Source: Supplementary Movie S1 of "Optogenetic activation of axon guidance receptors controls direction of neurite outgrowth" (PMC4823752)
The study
The authors fused the axon guidance receptor DCC to Arabidopsis cryptochrome 2 (CRY2), a protein that clusters in blue light. They tested the fusion, PA-DCC, in cultured cells, chick neurons and living C. elegans.

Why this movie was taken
It is the time-lapse example of the assay in cultured neurons. A dorsal root ganglion neuron from an E9 chick embryo, expressing PA-DCC, grows on laminin; in the standard assay the medium contains Sp-cAMPS, which activates cAMP-dependent kinase. Single panel, greyscale differential interference contrast (DIC), so no fluorescent marker is shown. Part of the growth cone receives 5 s blue-light pulses every 5 min, in a spot about 5 µm wide; a blue circle marks the lit region when shown. Printed clock in minutes, 0' to 9' in the usable frames, apparently about 1 min apart. The exact pulse times in this file are not stated. Scale bar 10 µm.

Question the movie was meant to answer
Does local blue light on one part of a PA-DCC growth cone affect its shape, movement or direction of growth, and if so how?

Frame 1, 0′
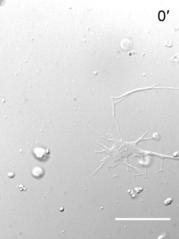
A sensory neuron's growth cone, the motile tip that steers its axon, is sampling the laminin around it. Actin polymerizing at the edge pushes out filopodia and thin veils while myosin-driven retrograde flow pulls actin back. Integrin adhesions to laminin resist that flow, so the balance among them sets where the edge advances, and microtubules from the axon then consolidate the favoured side. DCC normally biases this balance: in other work, netrin clusters the receptor, bringing together the FAK and Nck already bound to its cytoplasmic tails, which activates Src-family kinases and Rac/Cdc42 signalling to actin (PMC6080411, PMC4970703). Active cAMP-dependent kinase favours attraction, at least in frog neurons (PMC6080411). Here CRY2 should cluster the receptor without a netrin gradient, testing whether clustering on one side alone is enough to steer.

The growth cone is spread and exploratory, its thin body bearing filopodia several micrometres long at the front and on both flanks, with the axon shaft entering from behind. No flank clearly dominates, so this is a usable baseline, though one frame cannot show whether it is advancing. No lit region is marked yet. A long, sharply bent process that runs out of view behind the cone joins one flank by a fine strand. It could be a second neurite or the growth cone's own process swept rearward; either way, tension there could influence turning independently of light.

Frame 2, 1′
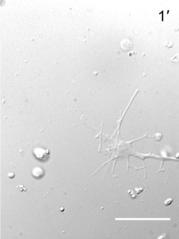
The growth cone has narrowed and rearranged its edge within about a minute, while the long process attached to its flank has been reorganised. The bent process no longer crosses the field; instead a straight process about 8 µm long rises from the same flank and appears to end freely. The growth cone may have let go of a distant attachment so that its own process recoiled and straightened, or built a new filopodium, since actin can assemble this fast; a second neurite that broke would look similar. One-minute sampling cannot separate these, but tension on this flank has probably changed.

The growth cone's thin veil has shrunk and several front filopodia have been lost or replaced, whereas one long forward filopodium and fine side processes along the axon persist, probably held by laminin adhesions. The axon shaft now reaches further into the former veil, suggesting early consolidation behind it. No lit region is marked, so none of this can be assigned to PA-DCC clustering.

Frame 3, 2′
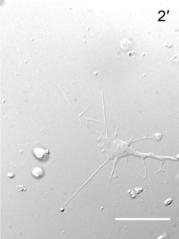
The growth cone is rebuilding its veil and reaching out on both flanks, partly reversing the contraction of the previous minute. Its body is again a broad, thin sheet, which fits Arp2/3-branched actin refilling spaces between filopodia. The long forward filopodium has lengthened from about 6 to 12 µm and swung sideways. Bundled actin growing at its tip faster than retrograde flow pulls it back could explain this speed. Its end now meets a particle that was already there, so it may have gained an anchor that can bear tension.

On the opposite flank, the straight process is probably the same one, now thinner, about as long, and swung roughly 30° toward the front, with its base shifted by about 2 µm. That mobility suits a free filopodium of this growth cone better than the stump of a broken neurite; filopodia in other cells also swing, twist and buckle as their actin core turns (PMC8960877). At the axon's neck, one side process has thickened, perhaps as cytoplasm enters.

No lit region is marked, so this remains exploration without a clear turn.

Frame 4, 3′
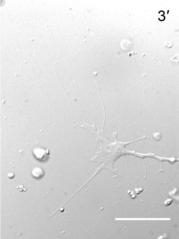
The growth cone is shifting its protrusive activity forward while drawing in processes at its neck. Its thin veil now spreads around the base of the long forward filopodium, moving that base out by just over 1 µm, as expected if branched actin fills in along a bundle held by laminin adhesions. The filopodium's tip has grown about 3 µm past the particle, so the particle is not its end anchor, as I had suggested.

Behind, the process that reached a round body beside the axon now ends short of it. The body barely moved, which fits a weak contact letting go. The thick process at the neck has mostly withdrawn from the small spot it touched; that spot was already there at 0′, so it is not a remnant of this process. Two fine side filopodia on the axon shaft look fainter but keep the same places, so they have probably stayed attached rather than been cleared. The straight flank process is thinner and bent, so it is no longer taut.

With no lit region marked, this front bias may be spontaneous and predates any demonstrable PA-DCC effect.

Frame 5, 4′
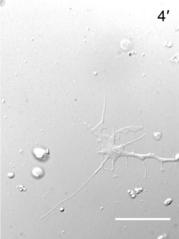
The growth cone has drawn its veil back while multiplying filopodia around itself, so last minute's forward bias has not held. The body is smaller and patchy, and the base of the long forward filopodium has fallen back about 1.5 µm, undoing the earlier advance. Probably actin assembly in the sheet slowed relative to myosin-driven retrograde flow. The filopodium's tip still gained about 2 µm, showing that bundled actin can keep growing while the sheet retreats; its shaft has also bowed off the particle.

At the neck, short slender processes have formed again where the thick one had withdrawn, and the two fine side filopodia on the axon shaft stand out clearly at their old positions, which suggests lasting adhesions there. New processes about 5 µm long also arch rearward on the opposite flank. Further forward there, the straight process is now sharply kinked, perhaps held at a local adhesion.

No lit region is marked, and protrusion on several sides argues against a committed turn.

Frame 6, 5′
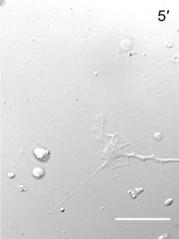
The growth cone is pulling in its longest explorers and gathering cytoplasm on the flank opposite the long forward filopodium. That filopodium has lost about 2 µm, erasing last minute's gain. It remains straight, so it is probably shortening under tension as retrograde flow outpaces actin assembly at its tip. The kinked process opposite has lost its outer 3 µm or so, and a ragged, branched fringe of short protrusions now occupies its base. The rearward arches there have collapsed to a short, thick stub, and a ridge of thicker cytoplasm links this area to the body. Probably, filopodial material is being drawn in and reused for new short protrusions, though buckling and collapse could look similar.

Across the axon, the neck processes have been replaced by, or swept into, two short rearward ones, while one slender process behind the body persists.

This is the first hint of a bias toward one flank, but much of it comes from retraction, and without a marked lit region it cannot be credited to PA-DCC.

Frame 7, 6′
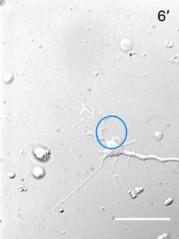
The growth cone now has its first marked blue-light region, over the flank that was already gathering cytoplasm, so that bias precedes the first demonstrable stimulus. The light is probably bringing PA-DCC receptors together locally and letting their tails recruit actin regulators. In other cells, soluble CRY2 variants took about 0.5 to 2.5 minutes to reach half their clustering after a 1 s pulse (PMC5601944), so clustering may only be building. DIC cannot show it, and this single frame may be too early to show its effect on actin.

The branched fringe of that flank now reaches about 3 µm further outward, beyond the lit spot. Meanwhile, the long forward filopodium has lost just over 1 µm more and its base has become bent, consistent with slackening or cytoplasm entering it. The rearward process near the lit spot has shortened by about 2 µm, so not everything on this side is growing. Small processes below the neck have reoriented, with the slender one behind persisting.

The overlay tints the enclosed cytoplasm, and this frame has stronger contrast everywhere, even in unmoving particles, so brighter or thicker-looking cytoplasm is not evidence of accumulation. The useful test is whether protrusion on this flank now persists rather than reversing within a minute.

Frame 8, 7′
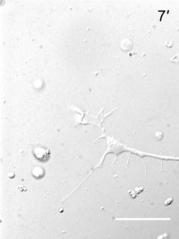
The growth cone is now committing material to the recently lit flank: its protrusions there have outlasted the minute I set as a test, and its body has filled into a thick triangle pointing that way. With the overlay gone and static particles back near their earlier contrast, this cytoplasm can be trusted. A narrow stalk links it to a branched outer fringe, where a small veil has spread and clear processes about 3–4 µm long fan out just beyond the lit area. Clustered PA-DCC could be driving this through Rac/Cdc42 and actin; in other cells, even small CRY2 clusters take up to about 10 minutes to dissociate in the dark (PMC5601944). The earlier bias could still explain it.

Opposite, the long forward filopodium has lost about 2 µm more, yet its base has thickened for about 3 µm, so the cone is forked rather than fully turned. The short rearward process near the lit spot has gone. The axon has straightened and its distal part has shifted just under 1 µm toward the lit flank, suggesting that adhesions there are now pulling on it.

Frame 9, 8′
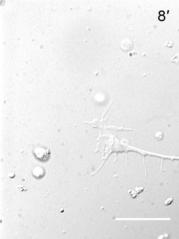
The growth cone is resolving its fork mainly by dismantling the branch opposite the lit flank. The long forward filopodium has lost about 7 µm in a minute, against 1–2 µm in each earlier one, leaving only about 5 µm beside the body. Retrograde flow alone would hardly shorten it that fast, so its thin outer part probably lost its adhesions and recoiled or rapidly disassembled.

Meanwhile, a ragged veil about 2 µm wide now fills the notch between the two branches, next to the previously lit flank, as Arp2/3-driven actin could do. Further out on that flank, the small veil has collapsed inward, but one process reaches about 1 µm further and another, about 6 µm long, now points rearward, either new or swung round. “Committing” was therefore too strong last minute: this flank persists but is still remodelling.

Locally clustered PA-DCC could be drawing actin and membrane away from the opposite side, but failed adhesion there would also tip the balance.

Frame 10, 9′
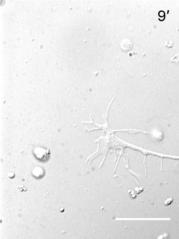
The growth cone is consolidating its recently lit flank while starting new exploration on the other side. A continuous column of thick cytoplasm now replaces the narrow stalk to that flank, and the end of the axon shaft reaches about 2–3 µm further, angled toward it. This is the clearest sign yet of a turn: microtubules and organelles are probably following the side with the more stable actin and adhesions. The flank gained strength more than reach, as its outermost process advanced under 1 µm, although its rearward one lengthened by about 3 µm to a round particle.

Opposite, several processes about 4–5 µm long now fan from the body and neck, and a kinked one of about 6–7 µm reaches rearward toward a particle cluster, so “resolving its fork” was premature. The former forward filopodium cannot be picked out with confidence.

Clustered PA-DCC could have stabilised the lit flank, but its bias preceded the marked light, and one growth cone without a control cannot establish cause.

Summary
A growth cone steers by trading actin protrusion against myosin-driven retrograde flow, with laminin adhesions deciding which protrusions hold and microtubules later strengthening them. Netrin normally gathers DCC to bias this balance; here blue light should cluster PA-DCC on one side through CRY2.

From 0′ to 4′ the sensory growth cone explored without commitment. Its veil shrank, respread and shrank again, while a long forward filopodium grew. At 5′ that filopodium was shortening and branched protrusions gathered on the opposite flank. The lit region, marked at 6′, covered this flank. By 7′ the growth cone was forked: thick cytoplasm pointed toward the lit flank, but also entered the forward filopodium's base. At 8′ that filopodium lost about 7 µm, and at 9′ a column of cytoplasm and the end of the axon shaft extended toward the lit flank, while new processes appeared opposite. It was therefore reorienting, but still exploring.

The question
The movie answers this partly. After local light, the growth cone keeps its protrusions on the lit flank, fills that flank with cytoplasm and loses its main opposing filopodium (6′ to 9′). The angled end of the shaft at 9′ is the best evidence of turning in the annotated frames. The same file continues to 25′, with further marks at 11′, 16′ and 21′ on the same side: the growth cone advances about 8 µm more, and the distal axon comes to lie roughly 30° from its original line, so the new direction was kept. This fits attraction by clustered PA-DCC, probably through stabilised actin and adhesion.

However, the flank was already favoured at 5′, before the marked light. An earlier pulse is unlikely, because the marks recur every 5 minutes from 6′ and the recording's illumination first changes then. The lit spot was also moved along with the growth cone, so light and growth cannot be fully separated. DIC shows no clustering, protrusions opposite return at 9′, and there is no unlit or light-insensitive control in this movie, so cause remains unproven.

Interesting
The flank that later won already carried a long, bent process at 0′. It looked like a neighbouring neurite, but from 12′ to 16′ this growth cone grows its own process from the same flank, which kinks rearward and runs out of view in the same way. The 0′ process was therefore probably its own. An existing protrusion or its adhesions may have primed this flank; that cause is a guess. Lighting the other flank would test it.

Processes return to the same places: one reaches the same round body at 0′, 2′ and 9′, another ends at the same small spot at 1′, 2′ and 9′, and two fine side processes on the axon keep nearly fixed positions. The spot was already there at 0′, so it may be an older adhesion remnant or a laminin clump that guides growth. I am moderately confident of the pattern, less of the mechanism; membrane and paxillin imaging could show whether old attachments are reused.

The forward filopodium's base thickened by 7′, just before its outer part was lost at 8′. Cytoplasm entry may not be enough to save a branch whose distal adhesions fail. Confidence is low from one event; imaging microtubules, actin and adhesions together would show which fails first.

